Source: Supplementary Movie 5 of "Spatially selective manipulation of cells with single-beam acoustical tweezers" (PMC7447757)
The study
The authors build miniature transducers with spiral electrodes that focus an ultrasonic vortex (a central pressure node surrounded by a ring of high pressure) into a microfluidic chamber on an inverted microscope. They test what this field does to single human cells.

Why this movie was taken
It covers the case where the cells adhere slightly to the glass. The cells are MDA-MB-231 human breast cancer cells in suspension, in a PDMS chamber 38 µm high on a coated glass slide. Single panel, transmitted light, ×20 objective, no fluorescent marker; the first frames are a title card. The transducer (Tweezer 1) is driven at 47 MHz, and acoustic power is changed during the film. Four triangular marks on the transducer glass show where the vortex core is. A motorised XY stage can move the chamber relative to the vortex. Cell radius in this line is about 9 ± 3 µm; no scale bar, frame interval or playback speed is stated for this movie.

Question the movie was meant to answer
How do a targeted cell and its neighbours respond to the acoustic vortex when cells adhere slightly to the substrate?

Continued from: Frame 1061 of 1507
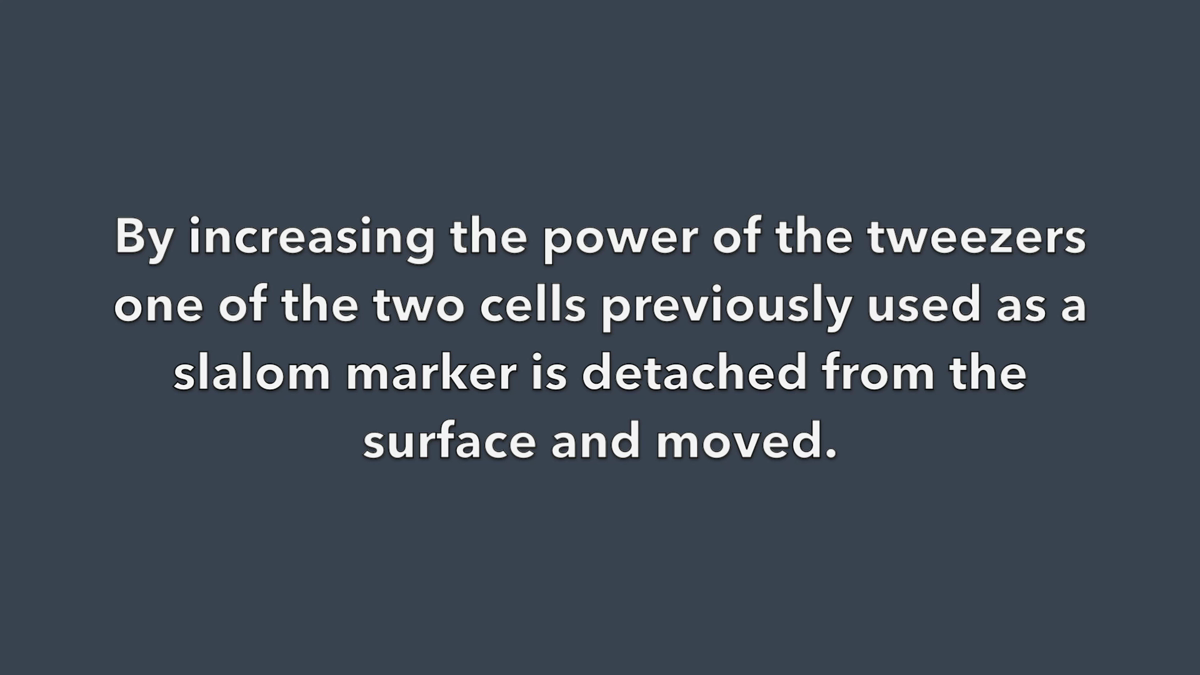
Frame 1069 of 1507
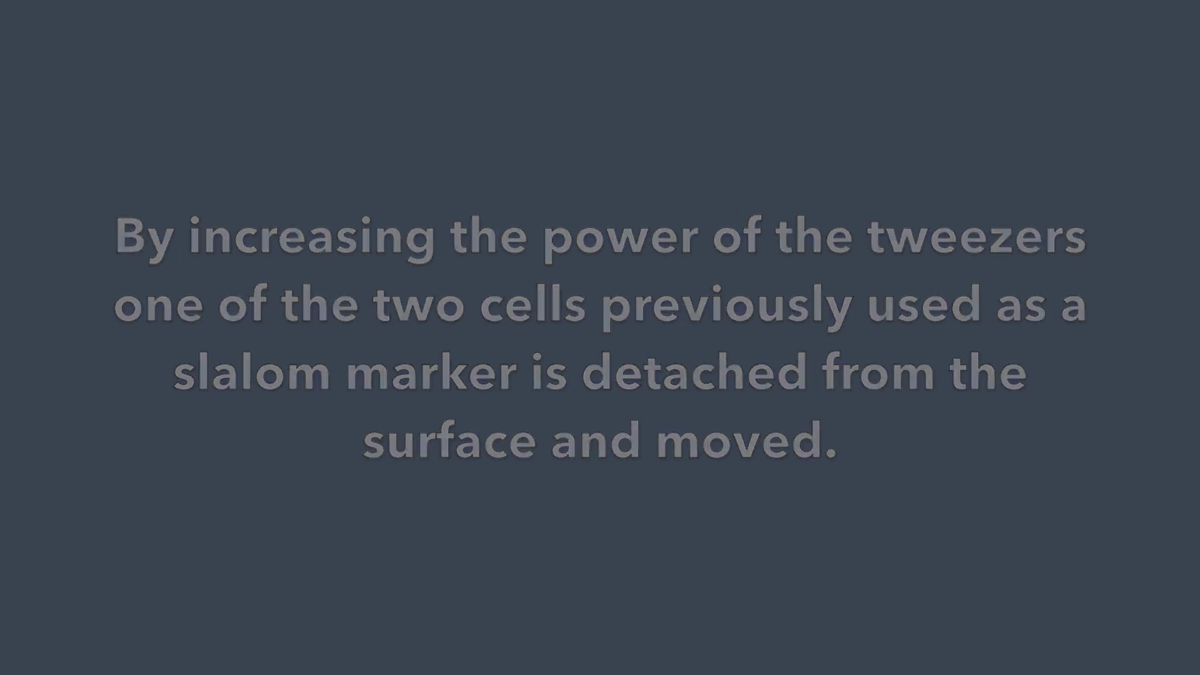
The cells are still hidden while the caption fades, so this interval shows nothing about how the marker cell lets go, and its attachment remains known only from its having followed the glass earlier.

When footage returns, the manner of release could be as telling as the release itself. In other cells pulled off a surface, bonds anchored to the cortex tend to break together. Poorly anchored ones can draw out thin membrane tethers, letting the cell creep or recoil before it comes free. A tether may be too fine to see here, but recoil toward a fixed spot on the glass would hint at one. The first target's position also matters: if it still occupies the core, the marker cell may be meeting a neighbour as well as a stronger field.

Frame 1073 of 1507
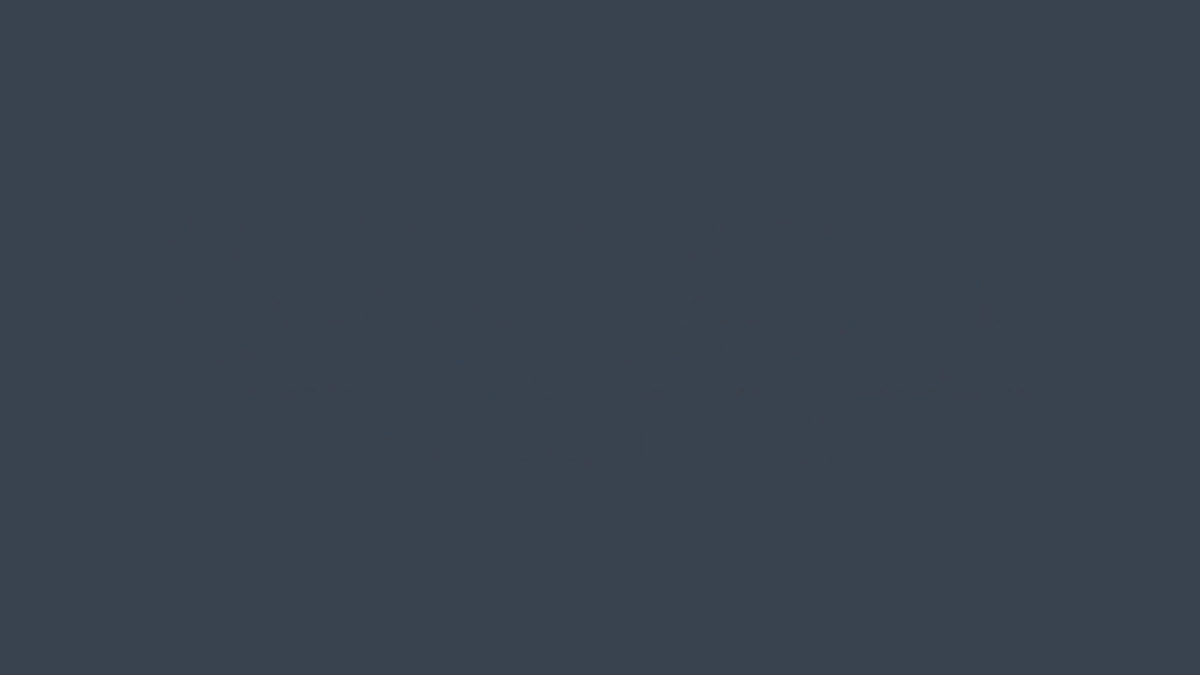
The cells remain out of view behind a now blank card, so the marker cell's attachment and release are still unobserved and nothing about the system can be said to have changed.

One control will be available as soon as footage returns: the other marker cell. It settled on the same glass and probably had a similar time to form bonds, so if it keeps pace with the scratches while its partner leaves them, the release reflects where the force is concentrated rather than a general loss of adhesion across the chamber. If both slip, a wider field, streaming or simply weak attachment becomes more likely. Cell-to-cell differences in bond number would still limit that comparison.

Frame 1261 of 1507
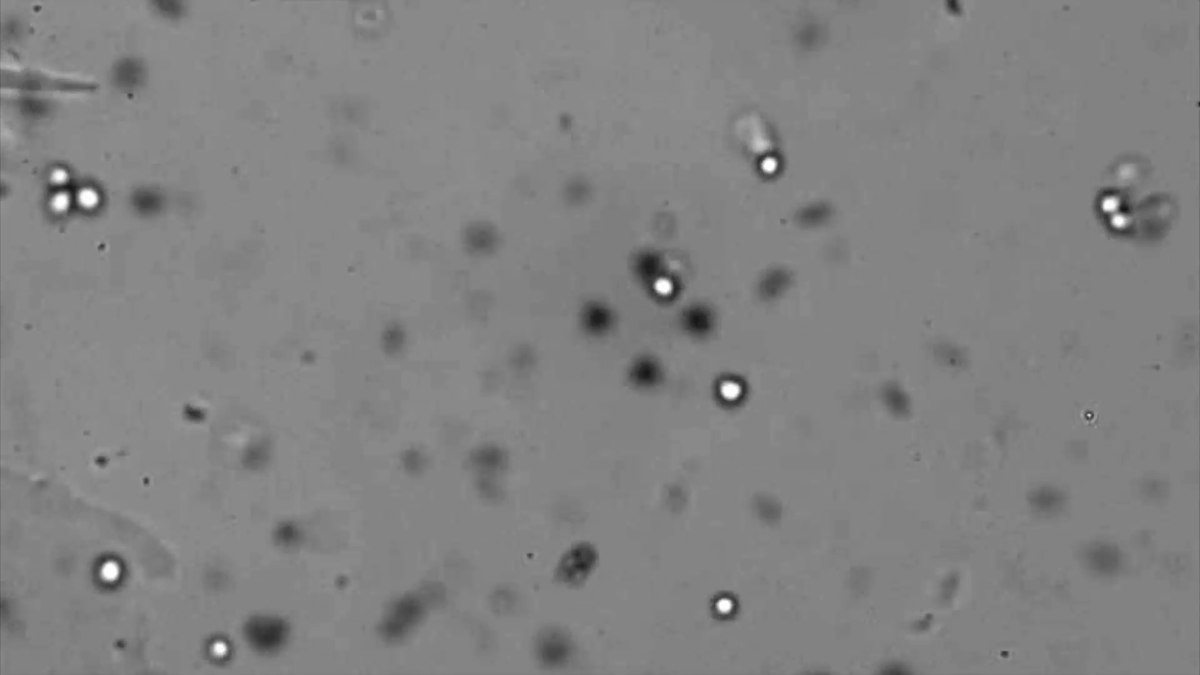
The vortex frees marker cell A while its labelled partner B stays bound. The first target is no longer in the core when footage returns, so A meets an empty trap. With the glass still, A sits fixed, then jumps about 0.4 of its diameter between successive sampled views. It wanders, jumps again and ends roughly two-thirds of a diameter away. It then stays among the marks as the glass carries B off without slip. Abrupt, stepwise release fits a few bonds failing in quick succession. A stays round with no resolvable tether; the small pale body beside it, steady before release, now swings around it, so the freed cell probably turns. The authors say power was raised to detach the cell and then lowered for transport, but neither change can be seen.

Selectivity is incomplete. Far away, a lone cell with a pale body, perhaps a bleb or damaged neighbour, leaves a nearby pair and slides about ten diameters over the glass, curving to within five or six diameters of the core. On the other side, about nineteen diameters out, another single slides some three diameters away from the core while a neighbour near it holds. Streaming probably contributes, and grip clearly differs between single cells.

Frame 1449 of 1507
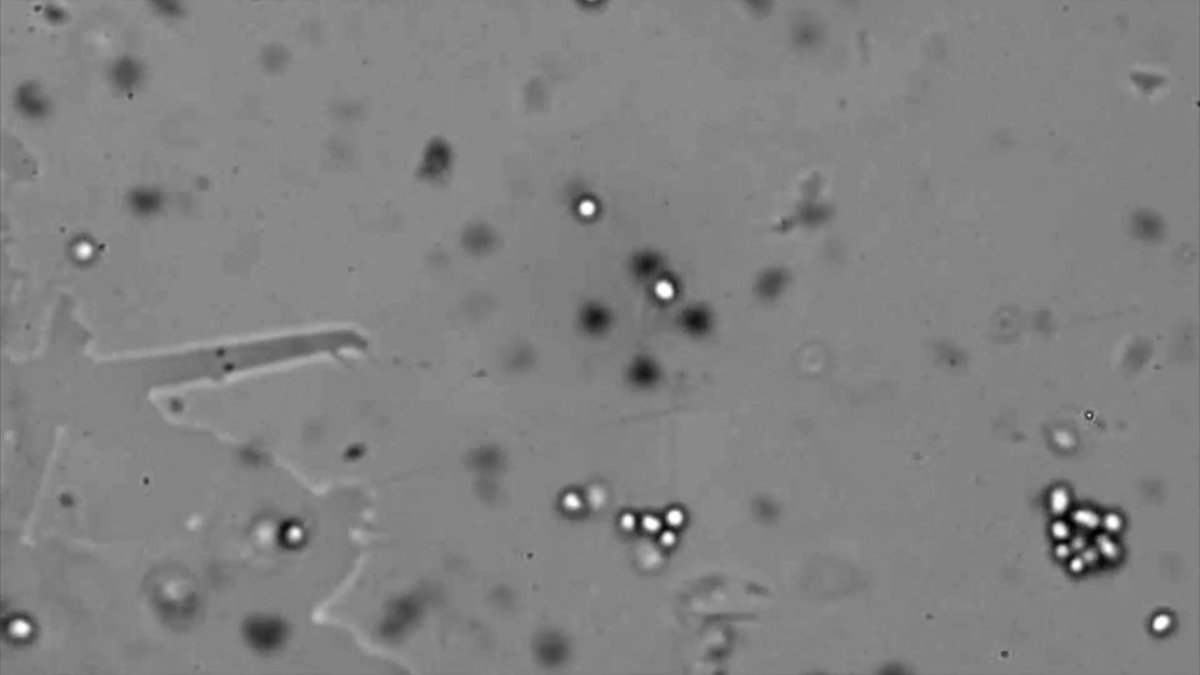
The vortex still holds the freed marker cell while the glass slides several cell diameters one way, then sideways, then onward. The cell stays round to slightly oval with no lasting drift, so any remaining bonds are too weak or short-lived to drag it away.

Its former partner rides with the glass out of view. Another single cell passes within about two and a half diameters of the core without measurable slip, so its bonds probably outlast the local force. The fast-sliding cell with the pale body now moves nearly with the glass before leaving view; it may have re-attached, or its drive may have weakened.

A newly arrived chain bends or pivots without breaking up. As the glass later carries it toward the core, it lags by roughly one diameter, though still many diameters away. The large cluster, about eighteen diameters out, turns as one body by more than a quarter turn during the fast slide, so it is held to the glass by few points, or none, while its cell–cell contacts hold. So far from the core, fluid drag or streaming is a more likely cause than the ring's direct push. Distance alone therefore does not predict which neighbours respond.

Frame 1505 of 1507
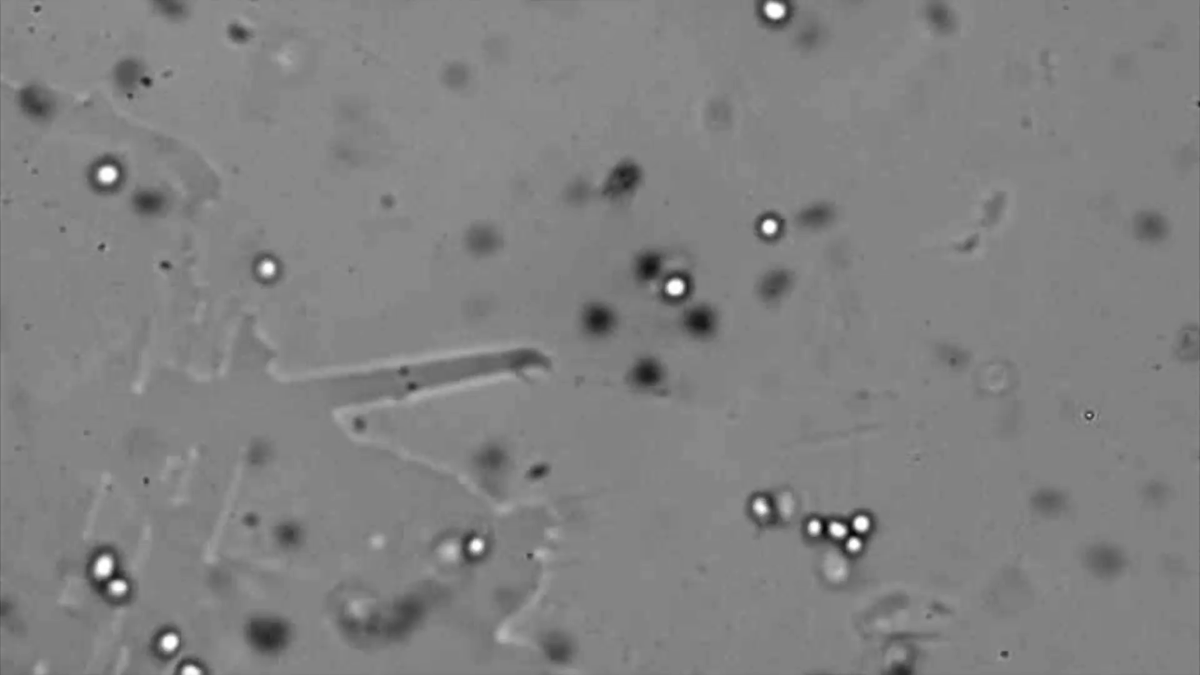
The vortex keeps the freed marker cell to the end of the film while the glass slides about six cell diameters, then stops. The cell remains round. It shifts by about half a diameter during the slide; afterwards the crosswise part of that shift reverses, but roughly a third of a diameter along the slide remains even with the glass at rest. Viscous drag alone would not leave such an offset, so residual contact or an uneven trap may contribute. Recapture by the glass is still not seen, and roundness alone says nothing about viability.

The single neighbour passes about three diameters from the core and keeps pace with the glass, so its bonds, if loaded at all, hold.

Other cells grip less securely. The chain slips toward the core side by up to half a diameter, partly after the glass stops, so lag behind a moving substrate cannot be the whole cause; outer-ring force or streaming is more likely. Far away, one cell swings by nearly a diameter around its neighbour, and a lone cell slips by almost a diameter as the glass slides, so weak attachment is not confined to groups. Slight adhesion thus sharpens selectivity only for the cells it actually anchors.

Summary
Rounded MDA-MB-231 cells settle on glass, where a few surface bonds probably resist radiation force. The vortex traps a cell if its pull exceeds those bonds, while the stage carries the glass past. No real-time scale is given, so times are frame numbers. Cells first appear by 305. By 489 one stays near the marks as scratches pass, so its bonds have slipped, ruptured or were never formed. By 677 a neighbour has been held for a time about six diameters out and a three-cell cluster has turned and slipped intact. By 853 the target has passed between markers A and B (around 727–745), which stay with the glass. Captions and blank cards hide the cells from 865 to 1073. Then A, still at first, jumps free between 1105 and 1108 and settles in the core by further steps, while B stays put. The authors attribute the release to higher power, lowered again for transport. The vortex holds A, still round, through 1505, while some singles and groups slip.

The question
The movie answers partly. A targeted cell can be held and moved relative to the glass (489–861), and a cell that first stays bound can be freed abruptly and then carried (1105–1505). Anchored singles, even two to three diameters from the core, follow the glass (853, 1449, 1505), so slight adhesion can protect neighbours. Selectivity is incomplete: other singles and groups slip, turn or slide, some almost twenty diameters away (677, 1261, 1449, 1505). Adhesion was never measured, the power change is invisible, and there is no sound-off control. The release therefore fits a power threshold but does not prove one, especially since the core was occupied when A was passed and empty when A was freed. The first target's release is unseen. Viability was not tested.

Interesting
First, grip differs between cells, and not simply by group size. Between 1075 and 1505, B and a nearby single stay within about half a diameter of their place on the glass while in view, yet a far single slides about four diameters and one with a pale body about ten. Against the scratch tip, two singles occupy matching positions at 861 and 1505, a third is displaced by nearly two diameters, and the chain has shifted by more than two and rearranged. The displacements are fairly certain, the cause is not: bond number, streaming or both. Test: image adhesions by interference reflection and ramp power on singles and groups, with tracer beads to measure streaming.

Second, groups slip and turn without breaking up: the three-cell cluster (677), the chain (853, 1449) and a large cluster that turns more than a quarter turn (1420–1447). Cell–cell contacts thus outlast substrate grip, although this line generally lacks E-cadherin and aggregates more when it is supplied [PMC2656544]. Moderately sure; sticky debris or other adhesion molecules could explain it. Test: calcium removal, DNase and blocking antibodies.

Third, pale bodies accompany some cells (A, and cells at 1261 and 1505), and A's swings around it after release, as if the freed cell turns. They could be blebs, damaged cells or merely out-of-focus cells. Low confidence. Test: focal stacks with membrane and viability dyes, sound on versus off.

